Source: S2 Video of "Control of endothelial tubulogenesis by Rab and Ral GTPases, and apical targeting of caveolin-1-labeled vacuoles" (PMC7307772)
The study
The authors grow human umbilical vein endothelial cells (HUVEC) in 3D collagen type I gels, where they form vacuoles, lumens and tubes, and test which small GTPases and other membrane-trafficking regulators take part, using siRNA, inhibitors and fluorescent fusion proteins.

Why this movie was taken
It is one of a set of real-time movies pairing a GFP fusion with an mCherry fusion in the same culture. Here the cells express GFP-RalA (green) and mCherry-Rab11A (red), delivered by adenovirus; no siRNA or inhibitor is mentioned. It is a single merged view. Overlaid large arrows point to areas the authors want watched; small arrows mark what they call the developing apical membrane surface, the one facing the lumen. Many cells lie out of focus in the gel. The caption gives 24 h in collagen, but it is unclear whether this is the length of filming or the time before it. Playback is 8 frames/s; frame interval and scale are not stated, and about half the frames are repeats.

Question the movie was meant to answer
Where are RalA and Rab11A in endothelial cells during lumen formation, and do their distributions differ or change over time?

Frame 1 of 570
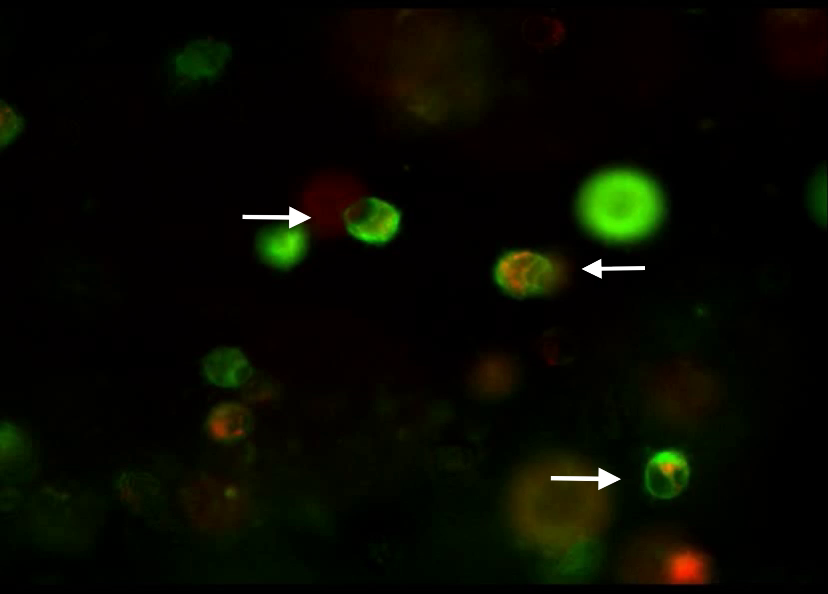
Single endothelial cells embedded in collagen I are starting to build internal space that could become a lumen. From other work, HUVECs in such gels engage collagen through integrins, activate Cdc42 and Rac1, and take up membrane and fluid into large pinocytic vacuoles. These gather and fuse in a polarised, perinuclear region to generate apical membrane, while matrix proteolysis opens room for the tube [PMC4728208]. RalA is known to act at the plasma membrane and on vesicles, partly through the exocyst tethering complex; Rab11A marks recycling endosomes, which could supply apical membrane. The experiment asks whether the two occupy the same membranes as the lumen forms.

At this point the in-focus cells are still rounded and mostly separate, with no evident tube, so they are probably early in morphogenesis. GFP-RalA outlines the cell cortex and the borders of dark internal compartments. In the lowest arrowed cell it also fills a bright cap at one pole, probably where most of the cytoplasm lies, and mCherry-Rab11A forms a compact cluster between that cap and two compartments. These compartments are probably vacuoles, although a nucleus could also exclude both proteins. In the central arrowed cell Rab11A forms broader internal patches and RalA rims the periphery. The distributions already differ, with partial overlap, but expression varies between cells and out-of-focus light could mimic some of that overlap.

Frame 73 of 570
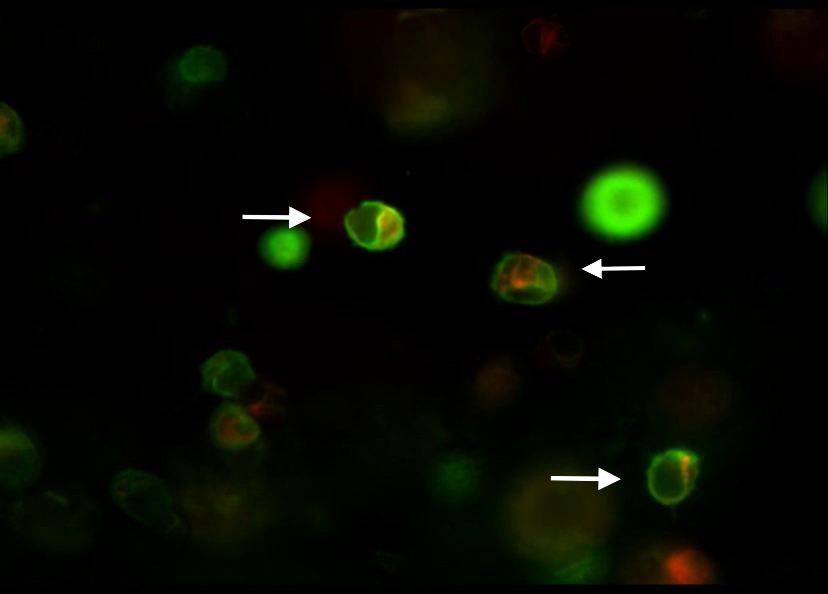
The endothelial cells are enlarging and consolidating their internal compartments, and cytoplasm is becoming polarised around them. In the lowest arrowed cell, the divided interior gives way to one large cavity bordered by GFP-RalA. Its RalA-rich cap thins as the cavity grows, and mCherry-Rab11A goes from a cluster between compartments to a strip along one side. In the upper-left arrowed cell a cavity expands gradually until it fills about half the profile. This growth favours vacuoles over nuclei, probably through fluid uptake and fusion, although cell rotation or a shift in focal plane could also merge two profiles into one.

In the upper-left cell, RalA is strongest where the cavity meets the remaining cytoplasm, and there it overlaps Rab11A. That face may be the future apical membrane, with Rab11A endosomes gathering behind it to supply membrane. The central cell is less advanced: its Rab11A moves from one side to a spot between several RalA-lined compartments.

Away from the arrows, a small group is assembling. Two RalA-bright cells and a third that is rich in Rab11A but poor in RalA start slightly apart and come into contact, with the third cell's Rab11A turned toward the contact.

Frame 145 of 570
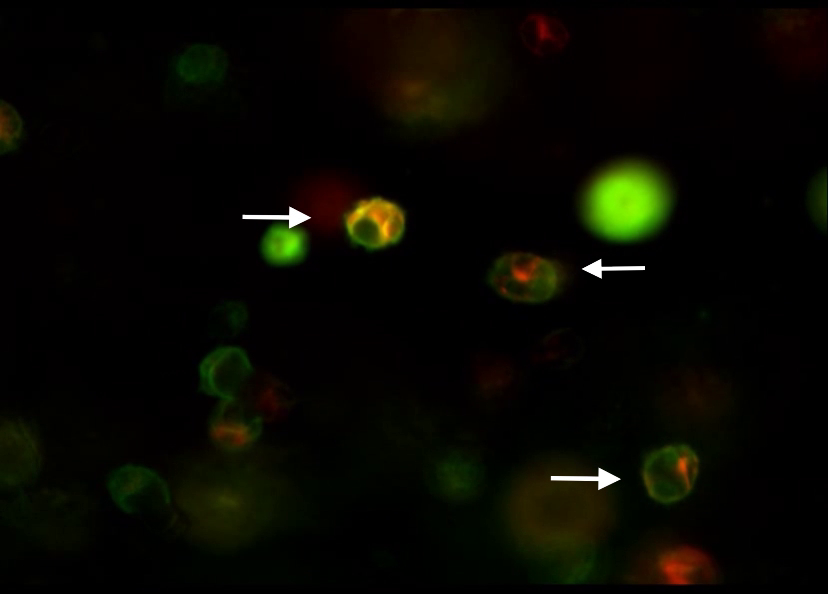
The endothelial cells are remodelling their cavities rather than simply enlarging them, while Rab11A membranes stay gathered beside these spaces. In the upper-left arrowed cell, the large cavity becomes a smaller, rounder profile late in the interval, and cytoplasm rich in both proteins spreads around it. Membrane fusion, partial emptying or rotation could each explain this. The lowest arrowed cell regains a RalA-lined partition across its cavity.

Rab11A remains polarised: in the central cell it forms a crescent cupping a small compartment, and in the lowest cell it persists as a strip at one side. In the group of three touching cells, the lower cell gathers Rab11A into a band away from its neighbours and opens RalA-lined spaces toward them. The Rab11A-rich third cell also opens a dark space facing that cell, and its Rab11A moves away from the contact. Both cells are therefore placing cavities on the shared side, with Rab11A membranes behind them, as would suit cells preparing a joint lumen. RalA still covers cortex and cavity borders. Rab11A signal rises relative to RalA in out-of-focus cells too, so some of the increased overlap may reflect changing reporter levels or bleaching.

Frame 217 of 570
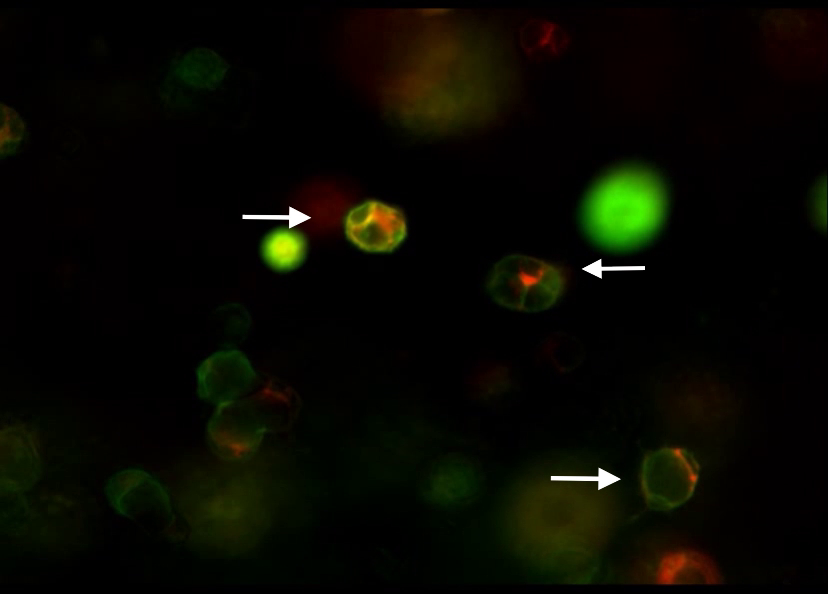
Two touching endothelial cells appear to open their cavities into each other. In the group of three, the RalA-lined side wall of the lower cell, where it meets the Rab11A-rich third cell, shrinks to a short spur, and one dark space then spans both cells beneath the upper cell. Rab11A lies at the far edge of each partner, so the recycling membranes face the shared space from opposite ends. Breakdown or parting of the two apposed membranes would do this; a wall leaving the focal plane is less likely, because the outer walls on both sides stay sharp.

In the lowest arrowed cell, the growing cavity pushes the partition toward one pole, leaving a flattened RalA-lined compartment there. Its Rab11A strip gradually thins into a patchy arc along one side, so that pole is kept while the cavity grows. In the central cell, Rab11A condenses from a crescent into a compact focus where several compartments meet, with RalA-lined partitions radiating from it. This probably marks recycling endosomes clustered near prospective apical membrane; no delivery is resolved. Those compartments sharpen abruptly at the end, when other cells also shift, so refocusing may explain part of that change. The upper-left cell remains divided, with Rab11A between its RalA-rimmed cavities.

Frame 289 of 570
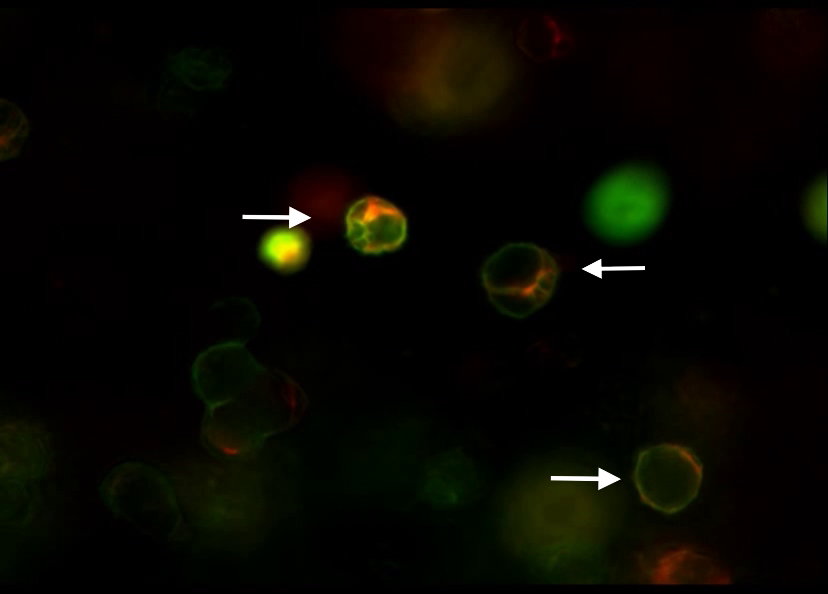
The endothelial cells are consolidating many vacuoles into fewer, larger cavities, and the central cell shows this best. Its upper compartments give way to one broad cavity by mid-interval, then the partition dividing the lower space shifts and fades. As the cell profile swells, small RalA-lined compartments remain at one side. Vacuole fusion with continued fluid uptake probably explains this, although rotation or focal drift could hide a partition. Rab11A in that cell spreads from its compact focus along the remaining septum and toward the small compartments, increasingly overlapping RalA. Recycling membrane may be entering the cavity border, or the expanding vacuoles may simply squeeze the endosomes into thin cytoplasm.

The lowest cell loses the flattened compartment at its base and rounds up around a single cavity. Its profile is about a quarter to a third larger, and the thin Rab11A arc stays at the same pole. In the upper-left cell, Rab11A gathers opposite a clearer RalA-rimmed cavity, with smaller vacuoles alongside.

In the touching group, the cavity shared by the lower and third cells widens, and its wall with the upper cell begins to fade at the third cell's end. Rab11A in the third cell shifts to its outer edge. RalA signal halves in one bright out-of-focus cell but falls only by about a tenth to a third in others, so that halving is not general bleaching.

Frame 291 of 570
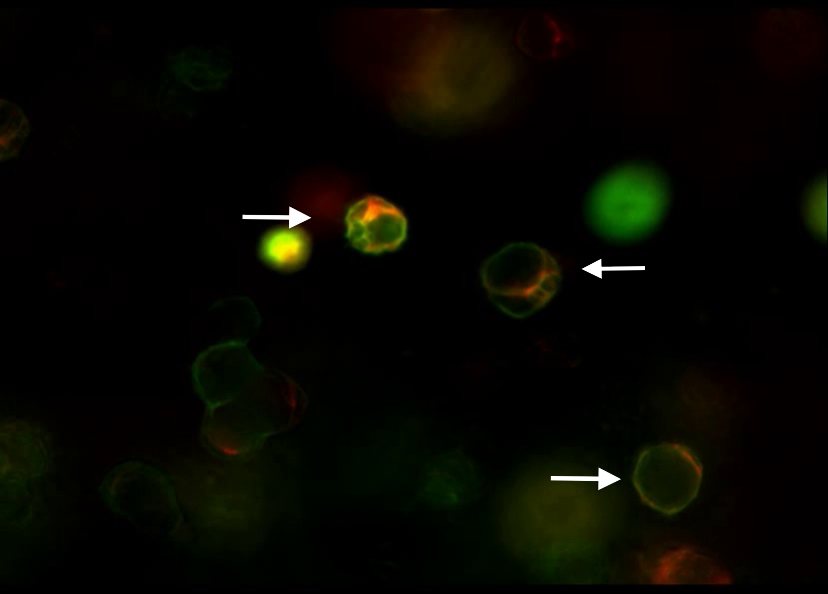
The endothelial cells largely hold their organisation over this very short interval, so the cavities and Rab11A poles persist from one time point to the next. The upper-left cell keeps Rab11A-rich cytoplasm opposite its RalA-rimmed cavity, and the lowest cell keeps its single cavity with the same thin Rab11A arc.

The one modest change is in the central cell, where the cluster of small RalA-lined compartments beside the large cavity becomes slightly broader and clearer, and the adjoining cortex bulges outward a little. Those vacuoles are probably swelling, or a slight rotation or focal change is bringing more of them into view; none visibly fuses with the large cavity. Rab11A still lies along the septum and extends between the small vacuoles, which fits recycling endosomes held in the remaining cytoplasm but does not show that they are delivering membrane.

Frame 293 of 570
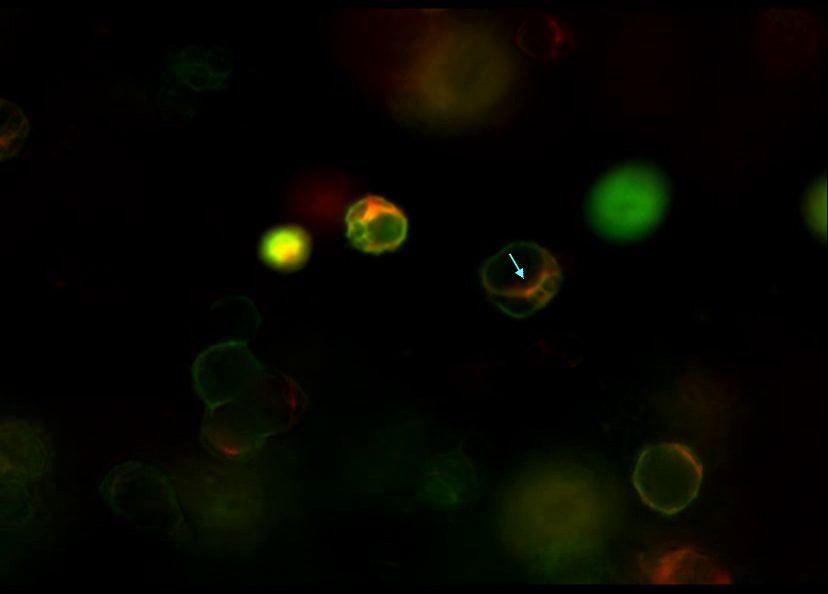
The central endothelial cell keeps its polarised layout, and the other cells do not visibly change over this very short step. The authors' small arrow now points from the large cavity to the septum where Rab11A is concentrated, so they read that face as developing apical membrane. This agrees with the earlier suggestion that the apical surface forms where a cavity meets the remaining cytoplasm, but no independent apical marker is shown.

The cavity border is asymmetric: Rab11A is strongest along the septum and beside the small vacuoles, while the opposite wall, pressed close to the outer cortex, carries mainly RalA. Recycling endosomes probably sit behind the septal face, where they could supply membrane to it, whereas RalA covers apical and outer surfaces more generally. The thicker cytoplasm there could also simply hold more endosomes. Rab11A looks slightly more diffuse along the septum, too small a change to distinguish spreading from tilt or focus.

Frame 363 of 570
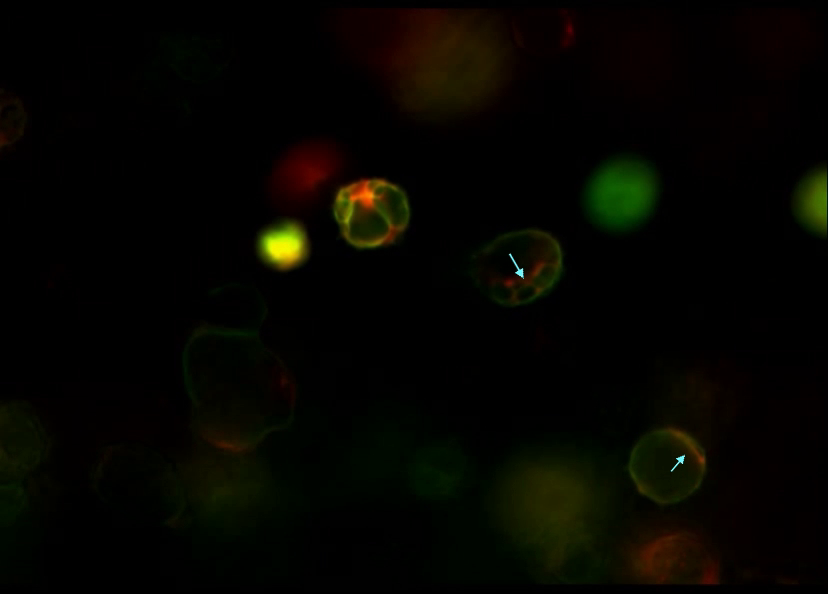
The touching endothelial cells join the upper cell's cavity to the space already shared by the other two, making one chamber bounded by three cells. The RalA-lined wall shortens from the third cell's end: its free edge draws back toward the outer junction, leaving a stub that is absorbed as the notch smooths out. It is gone by about frame 340, while the surrounding cortex stays visible, so the wall itself retracts rather than merely dimming. Rab11A remains at the outer edges of the lower and third cells, away from where the wall opened. This looks like cavities joining into a multicellular lumen, although fluid continuity is not tested. A dim fourth lobe stays walled off above.

In the central cell, a row of small RalA-lined vacuoles replaces the open space beneath the septum, and Rab11A forms a continuous band cupping the large cavity, with spurs between the vacuoles. This fits recycling membranes packed behind the presumptive apical face. The band later looks patchy, but the opposite wall also fades, so focal drift or tilt may explain it.

The upper-left cell swells and its broad cavity gives way to several compartments before a larger one reappears. Its Rab11A condenses into a focus where the RalA-rimmed partitions meet. New vacuoles, or rotation exposing existing ones, could produce this. The lowest cell retains its Rab11A arc, now marked as apical by the authors.

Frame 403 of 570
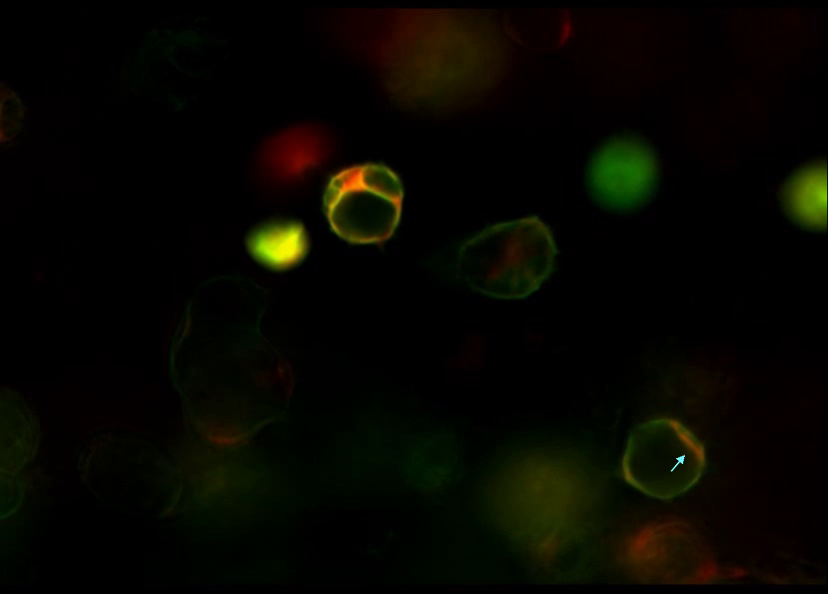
The touching endothelial cells add another chamber to their shared space in an abrupt step. The RalA-lined wall below the dim upper lobe, probably a fourth cell, is at full strength until about frame 391 and gone by 393, while the outer cortex keeps its signal. What remains folds onto the cortex at one side, carrying both RalA and a small Rab11A patch, and a single waisted outline is left. Loss this sudden, with recoil of the remnant, suggests that a stretched wall gave way rather than dimmed.

The upper-left cell is consolidating its vacuoles again. Its main cavity widens steadily into one large space, while the compartments on one side of the Rab11A focus resolve into a single larger one. mCherry-Rab11A spreads from that focus into a wedge between the cavities and along the main cavity's border, where it overlaps GFP-RalA. Recycling endosomes are probably packed behind the presumptive apical face, though sharper focus or rotation could contribute.

In the lowest cell, the Rab11A arc straightens into a band set slightly inside the outer cortex. Rab11A peaks at the cavity-facing line and falls by about half toward the outer surface, where RalA has a second peak, so the two surfaces are now distinct. The central cell loses its clear vacuole row, and its Rab11A band blurs into a diffuse streak, probably through rotation or defocus.

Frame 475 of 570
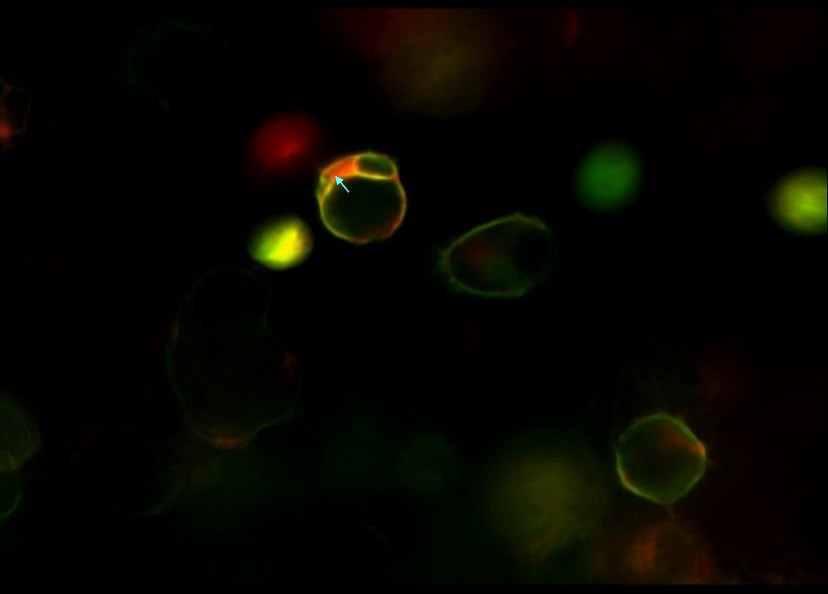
The upper-left endothelial cell is enlarging its main cavity at the expense of its smaller vacuoles and cytoplasm. The cavity widens gradually as the whole profile swells slightly. The larger neighbouring compartment flattens into a lens and the small side vacuoles are squeezed thin, but the septum between the cavities persists, so continued fluid and membrane uptake probably drives this growth rather than fusion between them. The lens interior holds several times more of both reporters than the main cavity, so it could be the nucleus pressed aside, or a thin vacuole with cytoplasm above or below it. mCherry-Rab11A is pressed into a cap at the same pole, behind the face the authors now mark as apical. GFP-RalA still lines the cavities and cortex.

The central cell lengthens and shifts toward the upper-left cell. Its Rab11A moves to that end, where short cortical projections appear, while a dark space opens at the other end; repolarisation or rotation could explain this.

In the lowest cell, the Rab11A band gives way to a spot at one end and a haze over the cavity, probably through tilt or defocus, and a thin process extends into the collagen from another side. The touching group keeps its single outline without a dividing wall, so the joined space is stable.

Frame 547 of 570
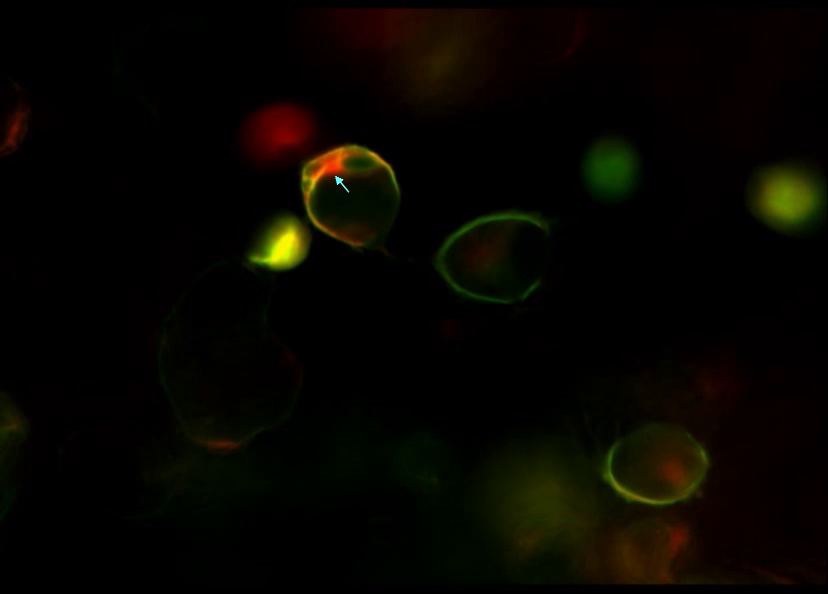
The upper-left endothelial cell keeps its large cavity and begins to extend a process from the opposite pole. Its outline stretches and then tapers late to a thin tip, with mCherry-Rab11A along the cavity wall near the base and in the tip itself. This may be early sprouting into the collagen, with protrusion opposite the main Rab11A cap. By the end a very faint RalA-labelled thread crosses the gap from the tip to the facing end of the central cell, so a fine contact between the two cells is possible. The Rab11A cap persists behind the authors' marked apical face, while the lens-shaped compartment dims and its septum blurs, more likely through tilt or defocus than fusion.

The central cell loses its short cortical projections, and GFP-RalA outlines a smoother, sharper cortex around a dark space that appears open at the far end. That wall may be thin or out of focus, so a true opening is not established. Its Rab11A stays hazy.

The lowest cell lengthens its thin process and then loses it, flattens into an oval and loses signal from its upper wall, with Rab11A shifting inward from the pole, probably through rotation or defocus. The joined group widens and keeps Rab11A at two separate edges, those of its original lower and third cells.

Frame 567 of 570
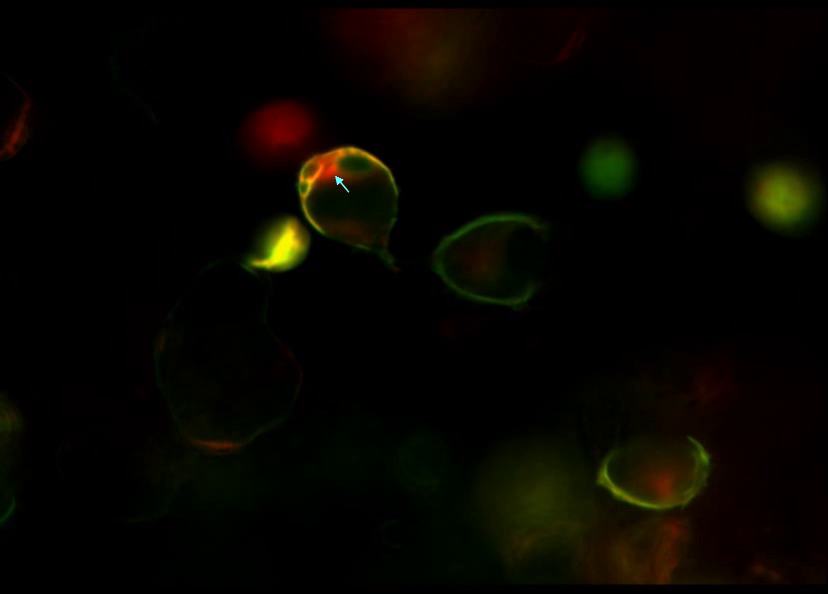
The upper-left endothelial cell is building its process into a sturdier protrusion while keeping its lumenal pole at the opposite side. The base draws out into a cone and the thin tip thickens and lengthens, bending slightly away from the central cell. GFP-RalA outlines the process and mCherry-Rab11A appears at its end, varying in strength from frame to frame, so some recycling membrane may be feeding the growing tip as well as the apical side. This strengthens the reading of early sprouting. The thick part of the tip ends in the gel; the faint thread toward the central cell is now barely above background, so any contact remains uncertain.

At the Rab11A cap, two small side vacuoles become rounder and more clearly rimmed by RalA. The lens-shaped compartment also sharpens and stays separate from the main cavity, which supports defocus rather than fusion as the cause of its earlier dimming. Rab11A fills the cytoplasm wedged between these compartments, behind the marked apical face.

The central cell's RalA outline narrows toward the sprouting cell, and its far end still looks open. The lowest cell's upper wall disappears altogether in a similar way, so both gaps probably reflect tilt or focus rather than true openings. The joined group keeps its wide, undivided space.

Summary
Endothelial cells in collagen build lumen-like space in two ways: by enlarging internal cavities, and by joining the cavities of touching cells. At frame 1, the in-focus cells are small and rounded: GFP-RalA outlines the cortex and compartments, and mCherry-Rab11A forms internal clusters. By frame 217, the lowest arrowed cell has one main cavity with a Rab11A arc at its edge, and two cells of an unarrowed group of three appear to share a cavity. By frame 293, the central cell has a broad cavity bordered by a Rab11A-rich septum. By about frame 340 the wall to the group's upper cell has drawn back and vanished, and between frames 391 and 393 the wall to a dim fourth lobe gives way, leaving one waisted outline. By frame 403, the upper-left cell has a large cavity beneath a Rab11A wedge, and by frame 567 it has a tapered process opposite its Rab11A cap. Progress is uneven within single cells, where partitions disappear and return. Fluid uptake and vacuole fusion, known from other work [PMC4728208, PMC5598984], probably drive that growth, with rotation or focus contributing to some changes.

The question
The movie answers this partly. RalA and Rab11A differ but overlap. RalA lines the outer cortex and most vacuole and cavity borders throughout (frames 1, 217, 293, 403, 567), including the walls between touching cells until they open. Rab11A is more restricted, changing from internal clusters (1) to a focus (217), then to septal or subapical bands and caps (293, 403), often on one side of the cavity. In the joined cells it stays at outer edges, away from the walls that open. The two overlap most at the cavity-facing border near Rab11A, which the authors mark as developing apical membrane. Rab11A therefore polarises more than RalA. Without an apical marker, separate channels or optical sections, overlap does not establish shared vesicles, and uneven changes in signal and focus complicate intensity comparisons. Function was not tested.

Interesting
1. Touching cells lose their dividing walls one after another (about 145 to 170, 293 to 340, and 391 to 393), leaving one outline with Rab11A at separate outer edges. One wall retracts slowly from a free edge and the last goes abruptly while nearby cortex keeps its signal, so dimming does not explain the loss. A companion movie pairing GFP-RalA with mCherry-Cdc42 shows the same loss between two differently labelled cells. Confidence is good that the walls open, moderate for a continuous multicellular lumen. Test it with junction and nuclear labels, and dye injected into one cavity.

2. The upper-left cell extends a process opposite its main Rab11A cap, with Rab11A at the tip (547 to 567) and perhaps a very fine contact with the central cell. Lumen and sprouting poles may form on one axis, with recycling membrane supplying both. Confidence is moderate for the process, low for supply and contact. Test it with 3D imaging of many cells, an apical marker and local Rab11A inactivation.

3. Rab11A keeps its pole in the lowest cell while the cell profile grows almost twofold (217 to 403). In similar cultures acetylated microtubules are subapical and vacuoles fuse near the nucleus [PMC4728208], so the pole may be anchored there, or endosomes may simply stay where cytoplasm is thickest. Confidence is moderate for persistence, low for cause. Test it with microtubule, centrosome and cytoplasmic-volume markers, and brief nocodazole treatment.

